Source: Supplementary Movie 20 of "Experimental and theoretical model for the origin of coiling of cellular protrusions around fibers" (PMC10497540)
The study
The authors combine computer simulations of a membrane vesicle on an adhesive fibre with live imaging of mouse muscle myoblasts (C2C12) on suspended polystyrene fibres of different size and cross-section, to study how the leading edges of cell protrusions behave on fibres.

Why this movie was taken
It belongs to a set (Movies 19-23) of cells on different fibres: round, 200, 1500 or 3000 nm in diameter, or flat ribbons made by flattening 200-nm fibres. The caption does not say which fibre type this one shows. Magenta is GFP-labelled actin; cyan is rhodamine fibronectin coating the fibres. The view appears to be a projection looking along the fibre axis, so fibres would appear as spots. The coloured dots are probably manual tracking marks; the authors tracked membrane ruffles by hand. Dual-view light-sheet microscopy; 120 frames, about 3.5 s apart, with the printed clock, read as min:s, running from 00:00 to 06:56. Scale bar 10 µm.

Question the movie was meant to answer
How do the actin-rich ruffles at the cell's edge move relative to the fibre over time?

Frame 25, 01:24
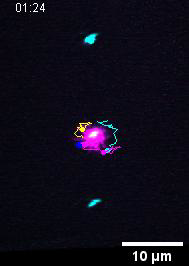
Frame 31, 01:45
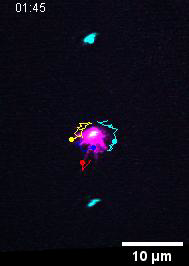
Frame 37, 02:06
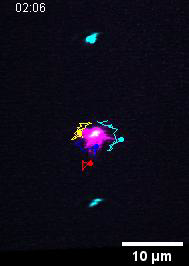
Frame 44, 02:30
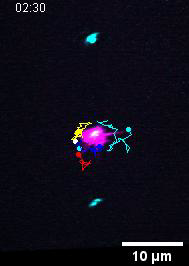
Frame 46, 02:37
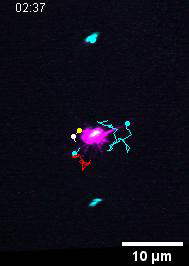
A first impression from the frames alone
Tracks end repeatedly in one narrow sector that lies along the tilt of the fibre sections. Seen: the last visible positions of several tracks (01:20, 02:58, 03:19, 03:58, 05:57, 06:07) fall at roughly 30-50 degrees above horizontal on the right of the core. The fibronectin sections tilt in roughly the same direction, most clearly the lower neighbouring fibre. Inference: if the fibre is a ribbon, folds may slide over its faces and be absorbed or halted at one sharp edge, where membrane must bend most. The notes recorded the clustering but did not link it to fibre orientation. Caveat: dual-view fusion can also smear objects diagonally, so the tilt may be optical.

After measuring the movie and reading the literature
Fibre is round; tracks stop at no edge
In one cell, 6 of 15 hand-drawn tracks of cell-edge folds end on the upper right, in three bursts that chance could explain, and because the fibre is a round 200-nm one the slanted spots cannot be the edge of a ribbon stopping the folds.

What could not be tested comes first. No bead images or electron micrographs are supplied, the single ribbon movie is viewed obliquely, and an overlay-free count of ruffle ends failed. Everything below concerns tracks drawn by hand in one cell, with one comparable second cell.

The first reader saw tracks of swinging actin folds stop on the upper right, saw neighbouring fibre spots slant the same way, and proposed that folds halt at a ribbon's sharp edge.

Ends do gather there: 6 of 15 lie between 22 and 53 degrees. Before correction the strength depends on the centre chosen, with p from 0.026 to 0.25. But the six come in three bursts, and with each counted once the pattern is no more than chance gives (3 of 12, p about 0.96). The end quoted at 03:58 is really at frame 71 and 8 degrees.

The slant is real in the image, about 30 degrees in both neighbouring fibres and steady. It is not a ribbon: the movie list says round 200 nm and maximum projection, below the 330-nm resolution. Both of the two end-on round-fibre movies have slanted spots, which meets the first reader's own refutation test. Residual blur or fibres inclined to the viewing axis would explain it; which one is inferred.

An edge also fits poorly. None of the 15 tracks ends on the opposite side, and at least three pass the supposed stop.

Local events account for five of the six ends by position. Three lie near the base of one long spike, though my raw-signal search did not recover that spike's angle. Two follow one meeting of ruffles moving in opposite directions near 50 degrees, with raw ridges approaching from both sides. The sixth has neither. Whether folds merge, hide one another or were no longer followed is untested.

One result leans against pure chance. Movie 19 also has upper-right ends, about 7 of 16, and about 5 of 16 lie within 20 degrees of its own, smaller tilt (borderline and eye-curated). That fibre is round as well, so this would point to viewing or tracking bias, not fibre shape.

Fig. 7B appears to show this cell's tracks, and the paper reports two-way rotation; it does not, in what I read, analyse end positions. What remains is a caution: spot slant in these projections should not be read as fibre cross-section.

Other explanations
Ribbon edge stops folds (first reader): about 2%. Against: round fibre; 0 of 15 ends at the opposite edge; at least 3 tracks pass the tilt direction: cyan f1-21 from 46 to -27 deg, cyan f29-71 from -37 through 33 to 8 deg, magenta ending f106 from about -78 through 31 to 49 deg.

Imaging-frame or tracking bias (blur along one diagonal hides ruffles, or the tracker loses them there): about 30%. For: Movie 19 is also a round fibre and also has upper-right ends; 5 of about 16 lie within 20 deg of its own tilt (hand binomial p about 0.03; about 0.09 if one borderline end is dropped); its ends sit lower than in Movie 20, as its tilt does. Against: symmetric blur should give ends on both sides; Movie 20 has 0 of 15 opposite, Movie 19 has one or two (about -161 and -180 deg).

Unidentified asymmetry of the cell or its surroundings: about 3%; n = 2 cells, not testable. A reviewer raised bias from manual tracking in general.

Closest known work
Nearest: PMC10497540 (opened in passages, the source): two-way ruffle rotation on round fibres, little on ribbons; does not examine where tracks end. What is left beyond it is only a caution that spot slant in these projections is not fibre shape.
PMC8960877 (opened in passages): filopodia rotate, sweep and coil; no fibre, no stopping sector.
PMC7374753 (opened in passages): twines from actin ruffles swing in 3D on suspended fibres; no circumferential stopping point.
PMC4289068 (abstract only): circular dorsal ruffle waves annihilate on meeting; a different structure.
PMC9982589 (abstract only): protrusions on suspended 1D fibres; no track-end analysis in the abstract.

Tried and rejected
Magenta and white dots were confused with the cell by the detector, so those ends were set by eye. Detection in Movies 19, 21 and 22 fragmented and includes false tracks; qualitative only, Movie 19 checked by eye. The upper-section measurement in a check was cropped and is replaced by a check. The polar kymograph is contaminated by overlay lines; the raw ridge search missed the f48-58 spike, so neither gives an independent count of ruffle ends. A check returned only optical-fibre papers.

